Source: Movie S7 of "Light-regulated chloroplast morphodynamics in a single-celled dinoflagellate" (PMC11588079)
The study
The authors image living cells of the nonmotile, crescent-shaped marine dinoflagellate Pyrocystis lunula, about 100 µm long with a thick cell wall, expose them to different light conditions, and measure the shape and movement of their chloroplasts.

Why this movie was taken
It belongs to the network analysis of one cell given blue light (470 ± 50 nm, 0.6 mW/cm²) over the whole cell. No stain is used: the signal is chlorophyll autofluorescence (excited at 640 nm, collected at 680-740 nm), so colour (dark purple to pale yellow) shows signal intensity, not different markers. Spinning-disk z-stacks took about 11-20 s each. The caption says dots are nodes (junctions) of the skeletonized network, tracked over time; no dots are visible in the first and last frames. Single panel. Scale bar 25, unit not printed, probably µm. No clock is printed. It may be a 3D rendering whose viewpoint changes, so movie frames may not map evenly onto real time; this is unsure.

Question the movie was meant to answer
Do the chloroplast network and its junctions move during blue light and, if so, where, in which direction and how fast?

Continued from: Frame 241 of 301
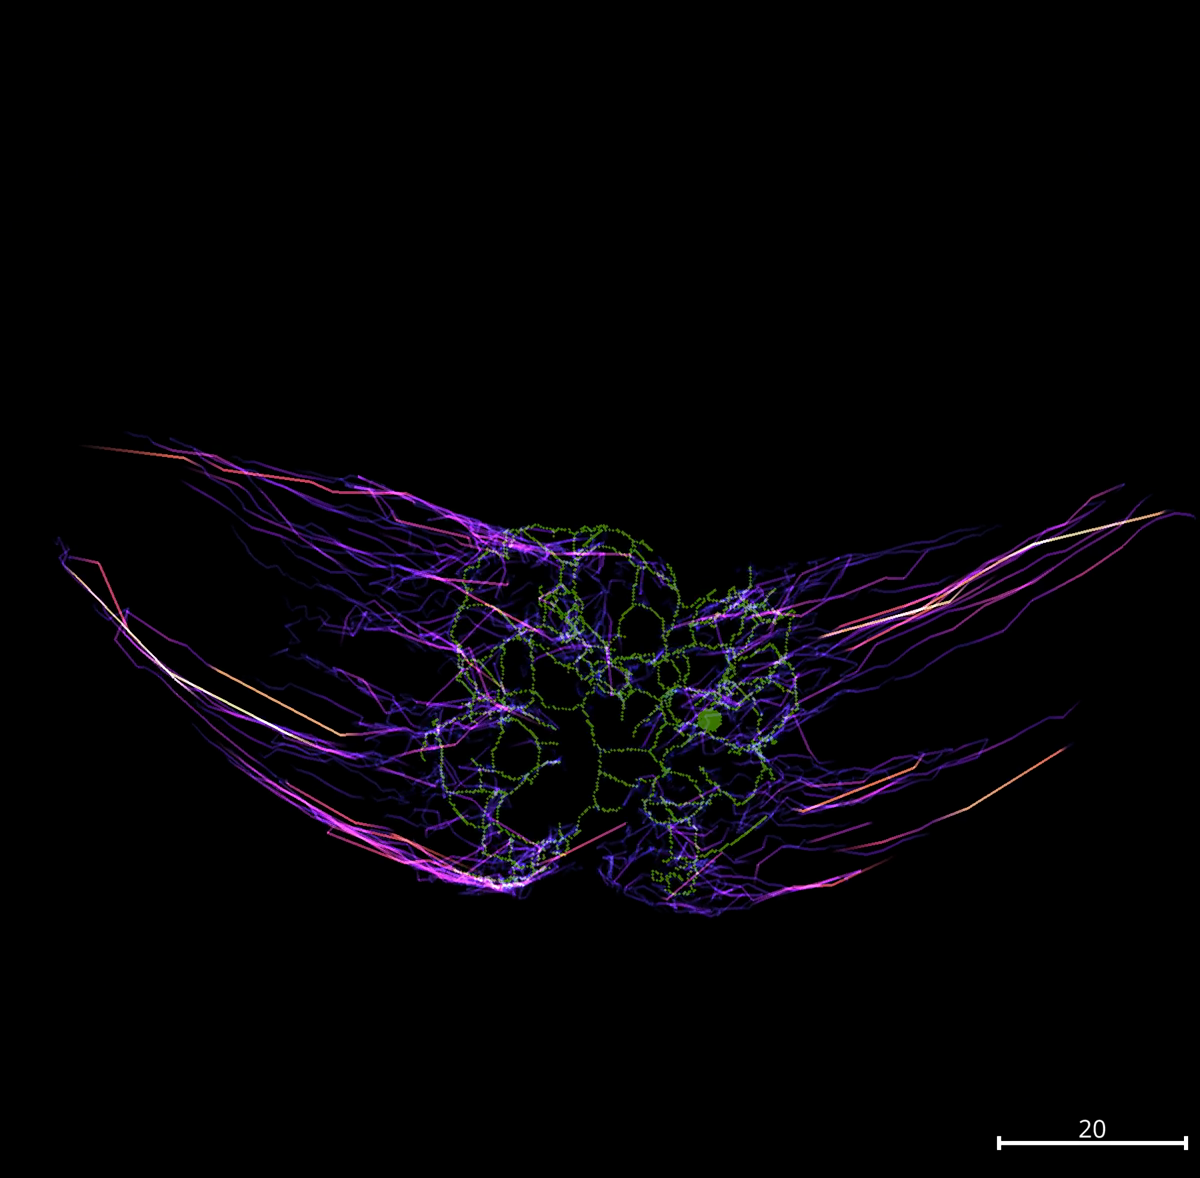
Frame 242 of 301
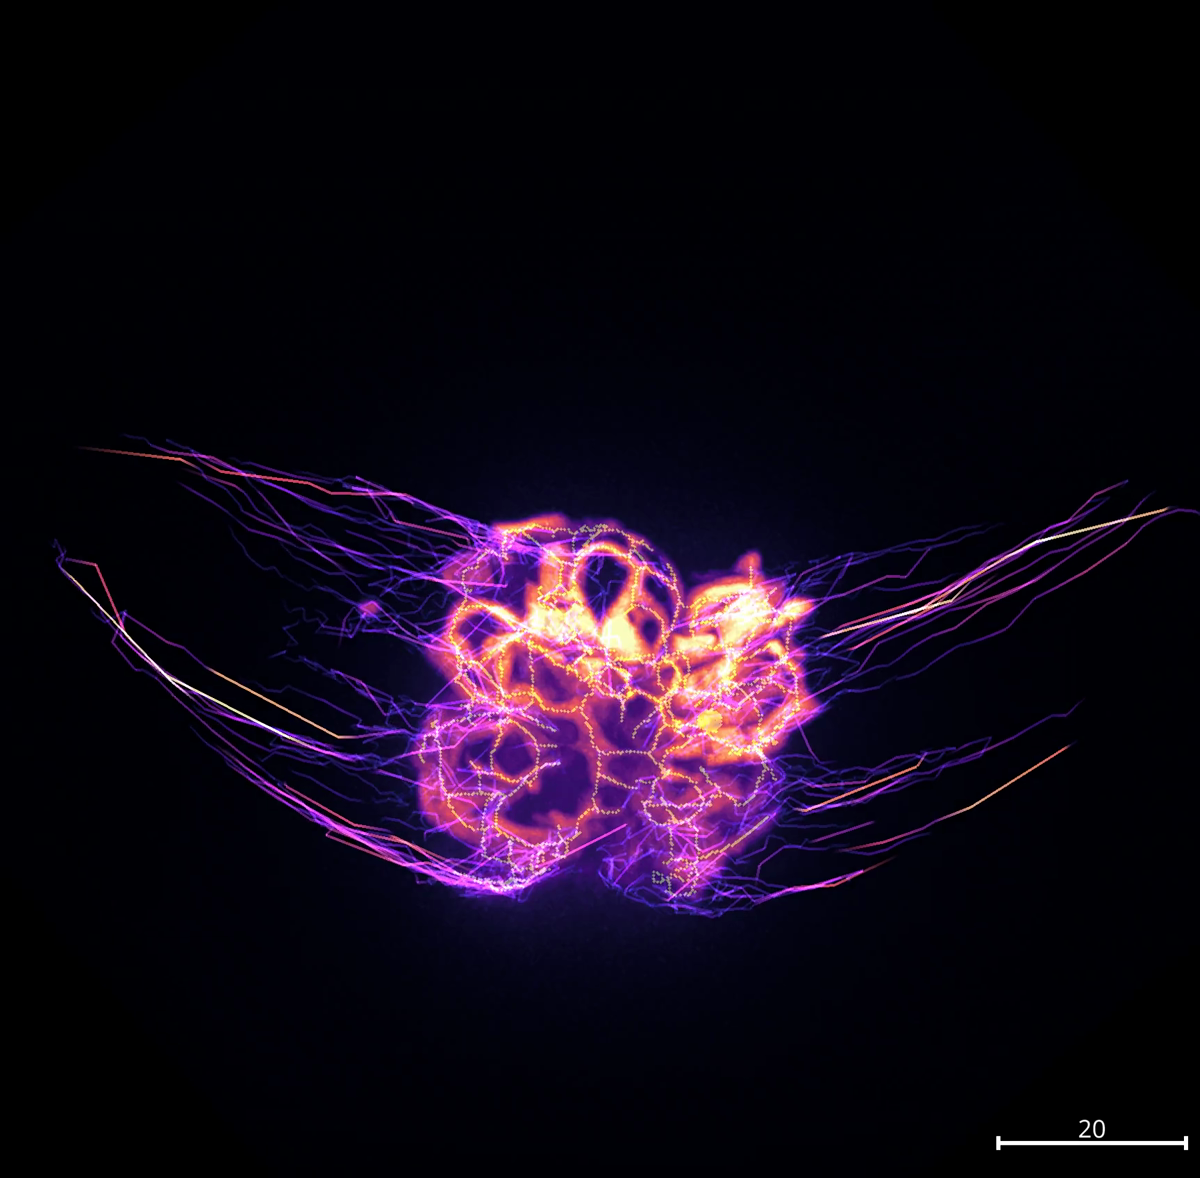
The plastid has not moved in this single step: the skeleton and tracks are unchanged, and the chlorophyll layer has simply been switched back on, showing what the retraction built. Plastid now forms thick walls around smooth, rounded gaps, packed most densely toward the concave side and in one half. The arms are almost empty of chlorophyll signal, so blue light should meet far less exposed pigment. The open gaps are probably vacuole or cytoplasm, whose volume could resist further compaction.

Short pointed tips on one side look like the last stubs of withdrawn strands. On the other, a small fluorescent spot lies outside the mass, either a detached piece or the tip of a strand too thin to detect.

The long midline strand follows a real, dim plastid band. Faint chlorophyll also seems to cross the larger gap near the missing link, so the loss I described may be skeletonization dropping weak plastid rather than a true break.

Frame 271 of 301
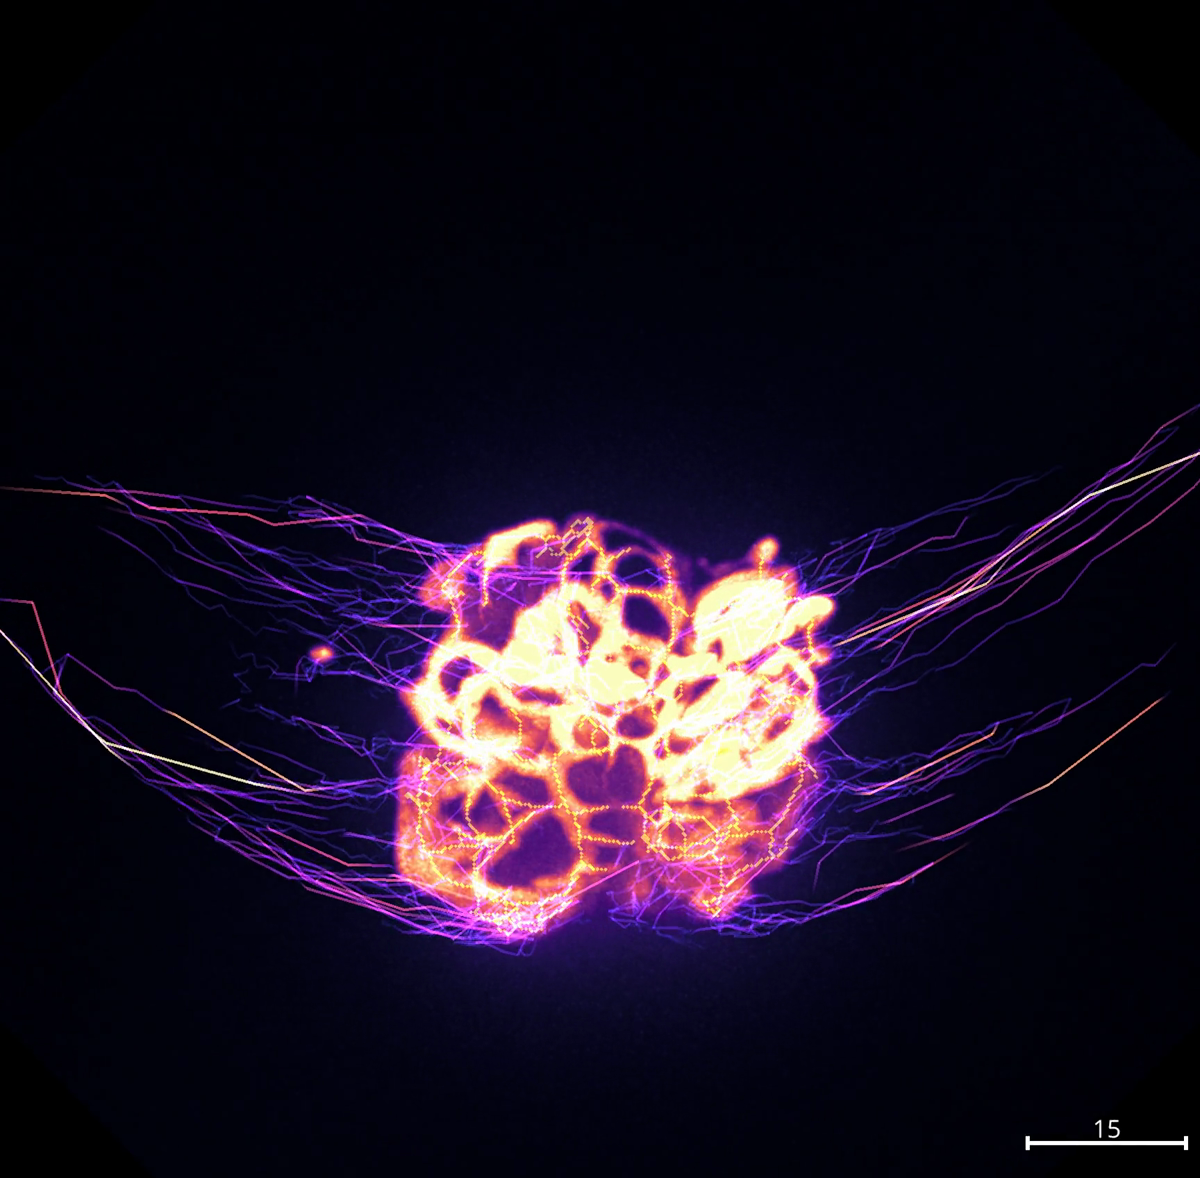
The compact plastid holds its central position and goes on remodelling locally, while bulk withdrawal has essentially ended. It spans about 41 scale units along the cell and 39-40 across, and no new long inward tracks appear. In the fixed-view recording of this same cell, roughly 8.3-9.0 min, it still creeps shorter by nearly 2 µm while its gaps drop from about 26 to 21 and hold the same share of the mass. Small gaps are probably merging or closing rather than the whole mass tightening. The small outlying spot stays put relative to old tracks once the turning view is allowed for, so it is probably a detached or stranded piece no longer being hauled.

Pointed stubs near the concave side look thicker, one ending in a knob on a narrow neck, as if slack strands were rounding up as traction fades. A link again divides the large gap in one half; faint chlorophyll already crossed it, so intermittent skeleton detection is likelier than breakage and repair. Midline gaps remain open.

Chlorophyll signal climbs steadily almost everywhere, including in the uncompacted spot, but the same-cell recording shows no such climb, so this comes from the rendering rather than tighter packing. The mass's strong signal therefore cannot measure self-shading.

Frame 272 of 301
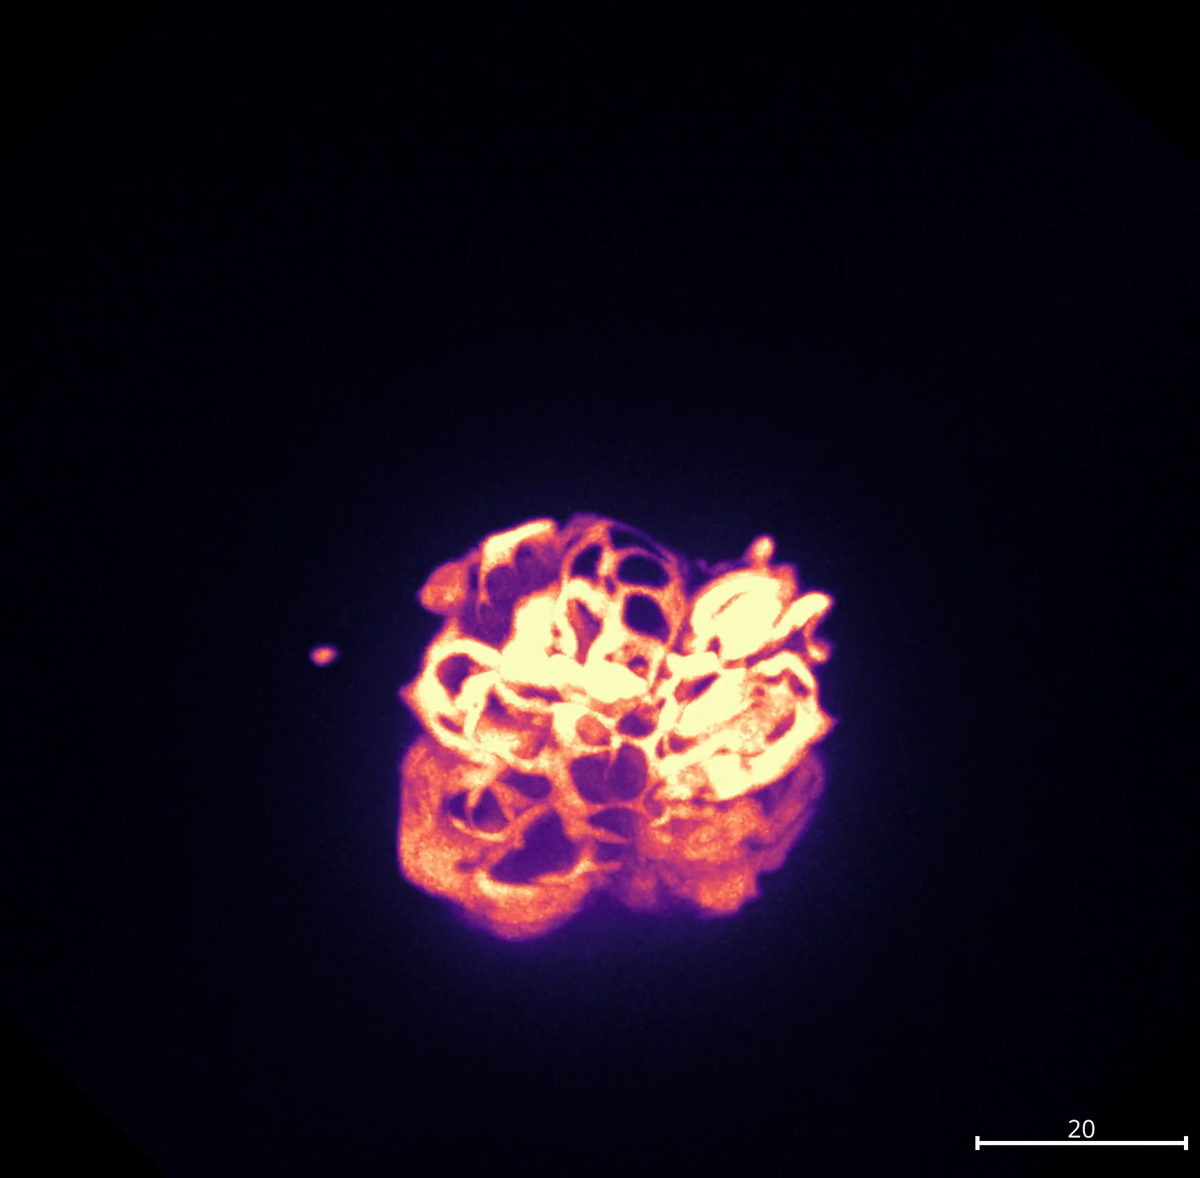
The plastid has not moved in this single step. Only the skeleton and tracks have been switched off, and the mass still measures about 41-42 scale units along the cell and 40 across, within the error of the zoom.

The bare chlorophyll signal shows plastid in two forms: thick, folded walls around rounded gaps in the middle and toward the concave side, and broader, dimmer sheets in two lobes beside the convex notch. Where the skeleton drew small polygons over the lobes' outer parts, the plastid often looks continuous. The crowded edge polygons I cited earlier are therefore partly artefacts and weaken that evidence for a more anchored middle, though the nearly still midline junctions still support it.

A thin spur hangs into a midline gap without visibly crossing it, perhaps an incomplete link or a strand at another depth. No detectable strand joins the outlying spot to the mass, so it is probably detached, though a thin or chlorophyll-poor tether could be missed.

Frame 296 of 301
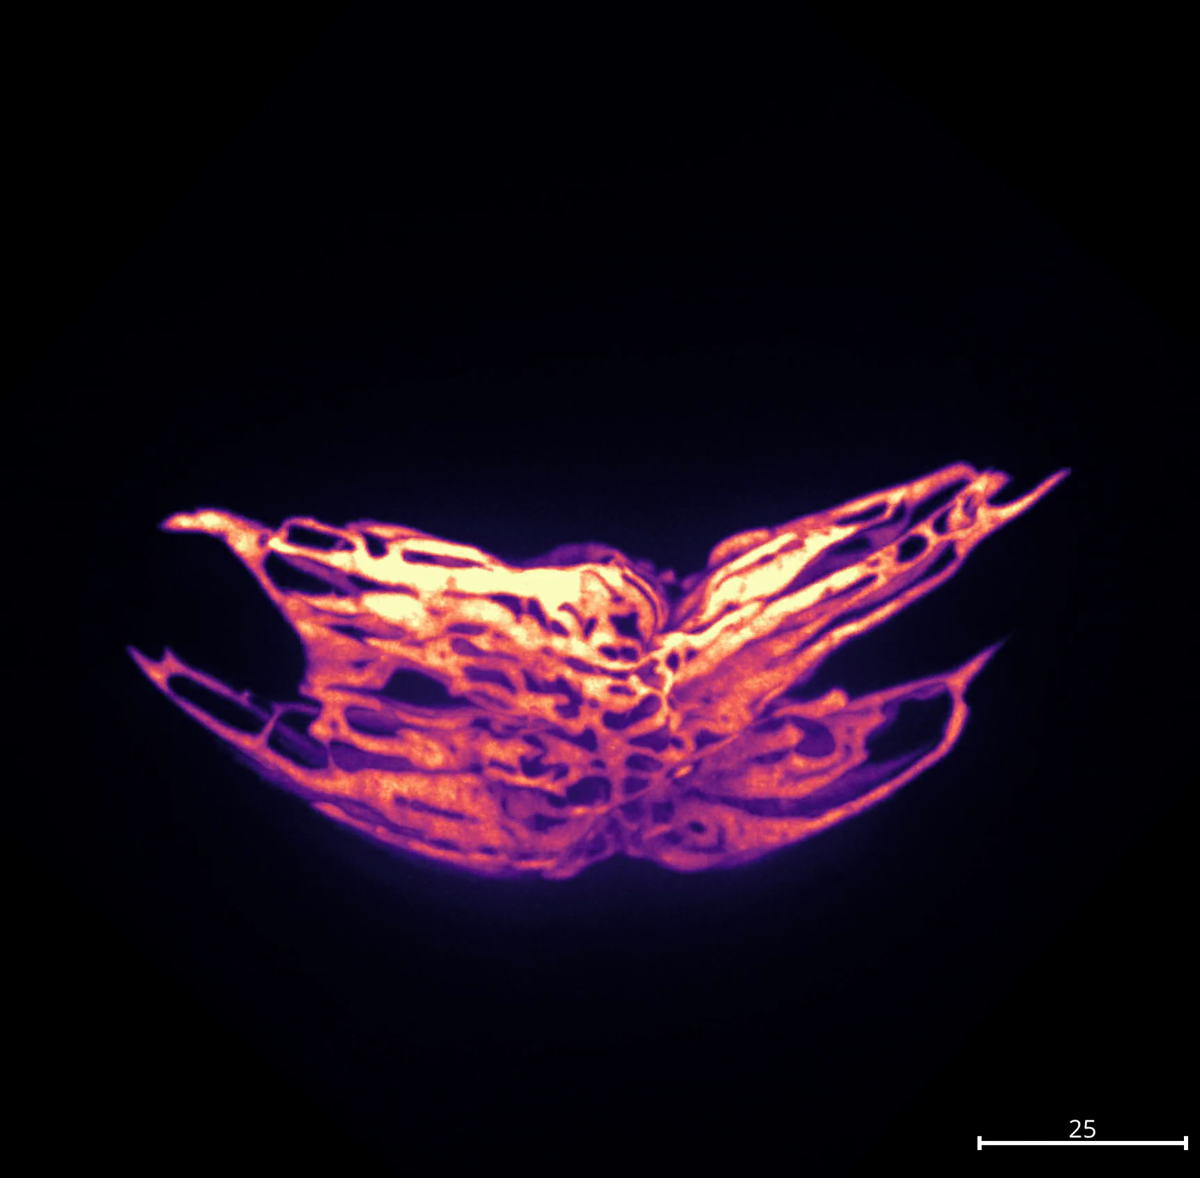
The plastid appears to stretch back into both horns, but this is the retraction played backward rather than recovery. It lengthens from about 41 to 111 scale units, slowly at first and then faster, mirroring the earlier rapid then slowing withdrawal. The horn loops, tapering tips and cleft between lobes return in their former arrangement, and each stage matches, in reverse order, a clocked recording of this same cell that ends compact at 9 min. Real recovery looks different: in another cell, plastid crept back over more than an hour after blue light was replaced by red.

Read in reverse, the sequence adds to the retraction. The outlying spot meets a strand tip when the plastid spans roughly 56 units, about 5 min into the retraction, so it was probably shed or stranded as that strand withdrew. Near the midline, many small slit-like gaps in the extended mesh correspond to fewer, larger, rounder ones in the compact mass. My picture of central polygons simply staying open is thus too static: as the arms packed inward, tension along their strands probably relaxed, or strands buckled, letting walls round up or gaps merge around a still nearly stationary middle.

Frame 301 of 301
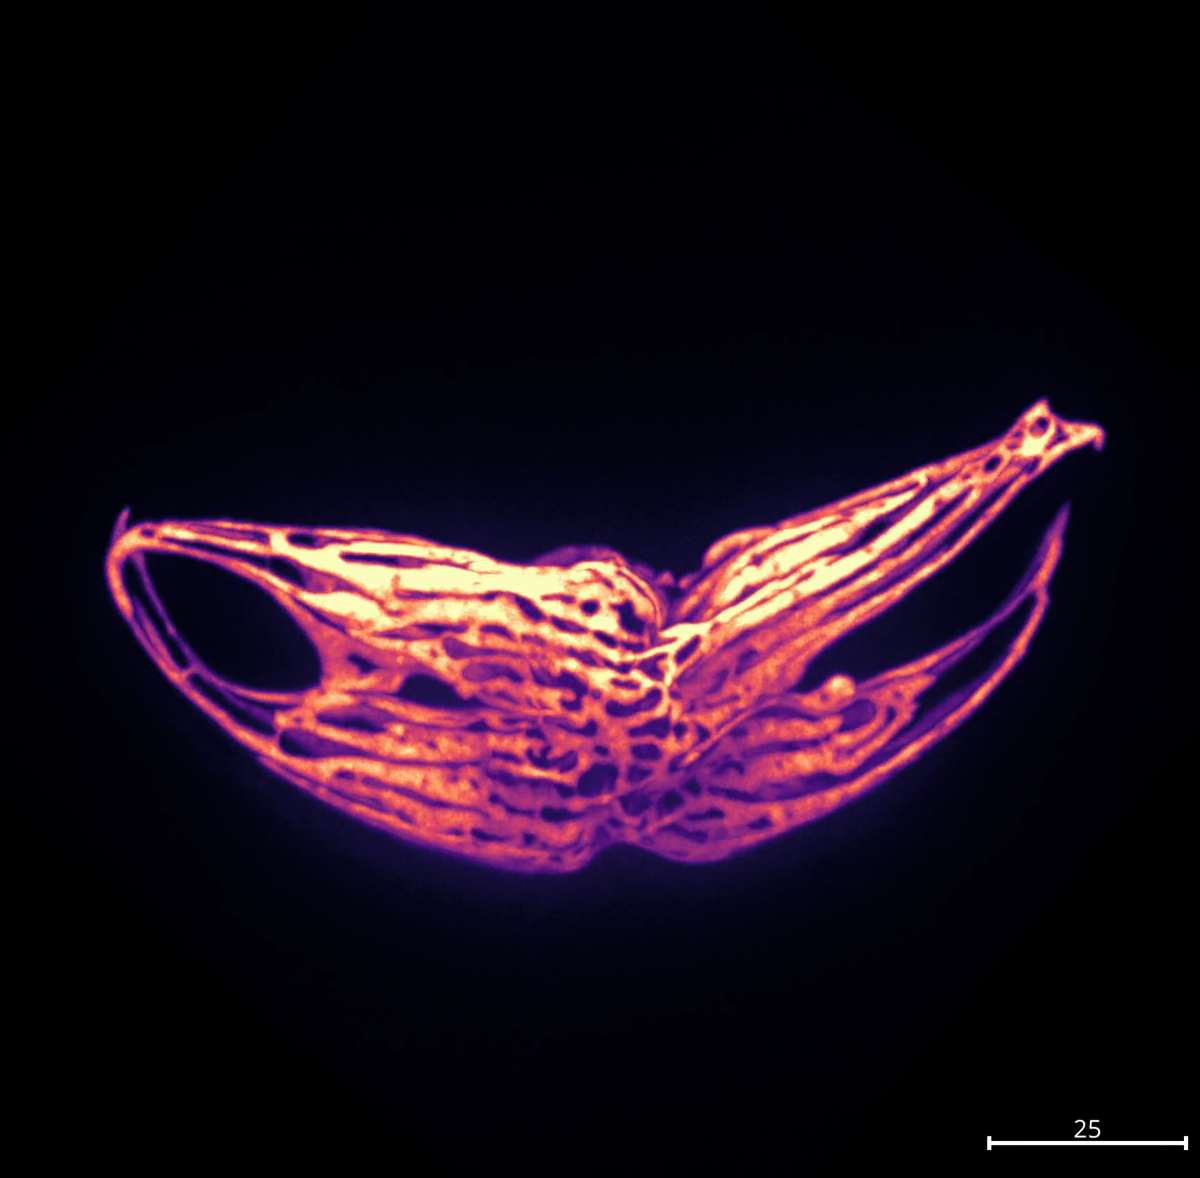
The plastid regains its starting arrangement, completing the backward playback of the retraction; the cell has not recovered. Its length rises from about 111 to 119, 122 and then 124 scale units and stops at the original span. Its outline overlaps the opening one by about 96%, whereas another cell that truly re-spread under red light recovered only about three quarters of its former outline after nearly two hours. The horn loop closes again and the rounded lobe returns beside its vacuole-like space.

Read in reverse, this shows how retraction begins: the network barely moves for the first half minute, then shortens in growing steps. The loop parts about 1 min in, after only about 2-6 units of shortening, when its horn bridge has thinned to a fine thread, so this bridge was probably an early weak point under tension, with the two freed sides then drawn in separately. Small slits near the midline change toward rounder gaps in this early phase, fitting relaxing walls.

Overall, this cell under blue light shows slow-fast-slow inward movement of arm junctions around a nearly still middle, with arm tips reaching about 0.2-0.4 µm/s. This movie has no unlit control, but in another cell a small blue laser spot drew in mainly the horn it struck, and the opposite horn followed mainly after the spot was moved there, so blue light is a likely cause.

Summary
The chloroplast of this *Pyrocystis lunula* cell forms a connected network: long, sparsely branched strands in the arms and a junction-rich mesh in the middle. In frames 1-149 it stays extended, about 124-126 scale units horn to horn. Its apparent shifts are a zooming, turning view of one time point; junctions slide in proportion to their dot values, so those values encode depth. After frame 152 it withdraws from both horns. Its length falls to about 102 units at frame 166 and 73 at frame 181, while its depth stays near 40. Its junction network spans about 40 by frame 220. Withdrawal then nearly stops, but the compact mass, about 41 units long at frame 272, keeps remodelling its gaps. Frames 272-301 play the retraction backward: the last frame overlaps the first by about 96%.

A companion recording of this same cell carries a clock. By it, frames 166, 181, 220 and 271 fall near 1.6, 3.2, 7.0 and 9.0 min, and one scale unit is about 1 µm.

Motors or cytoskeletal contraction probably draw the arms inward, though neither is labelled. Such withdrawal under strong light is thought to limit photodamage.

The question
Largely answered. The network and its junctions clearly move during blue light. Arm junctions travel inward from both horns, some over 30-40 units, along the cell and curving with its convex margin. Midline junctions barely move. Retraction starts slowly, speeds up after about 0.7 min, peaks near 1.6 min, eases by half, and is nearly over by 7 min.

Arm tips move inward at up to about 0.2-0.4 µm/s, and the two arms together shorten the plastid at up to about 0.6 µm/s. Within 10 µm of the midline, plastid moves at 0.02 µm/s or less. The longest straight track segments, about 15 units in one step of about 11 s, would mean 1.4 µm/s. That is far faster than any plastid tip, so they are probably linking errors.

This movie alone cannot show that blue light caused the movement. Other cells in the study support it: a blue laser spot drew in mainly the horn it struck, and replacing blue with red light let plastid spread again over more than an hour.

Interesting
1. The horn loop parts about 1 min in, after only about 2-6 units of shortening, and near 5 min a strand withdraws and leaves a fluorescent spot that then stays put. Plastid strands may break under tension. I am confident of both separations in the chlorophyll signal, less so that the envelope breaks, since a chlorophyll-poor tether could be missed. Membrane labelling, laser cutting of strands to look for recoil, and following real recovery would test this.

2. About 60 mostly slit-like gaps give way to about 20 rounder ones. Gap share of the mass falls by about half until 5 min, then rises again while the outline hardly shrinks, so the compact plastid redraws itself after the pull has faded. Strand tension may relax or strands may buckle while enclosed vacuole or cytoplasm resists compaction. The rounding is measured in projection; its cause is a guess. Vacuole dyes and changes in osmotic strength would test it.

3. The middle stays nearly still and hardly shortens, while inward speed rises outward through both arms. Contraction spread along the arms, with or without a central anchor, fits this better than arms drawn in as rigid units or uniform shrinkage of the whole network. My confidence in the pattern is high, in the mechanism moderate. Labelling nucleus, actin and microtubules, and disrupting each filament system, would help separate these.

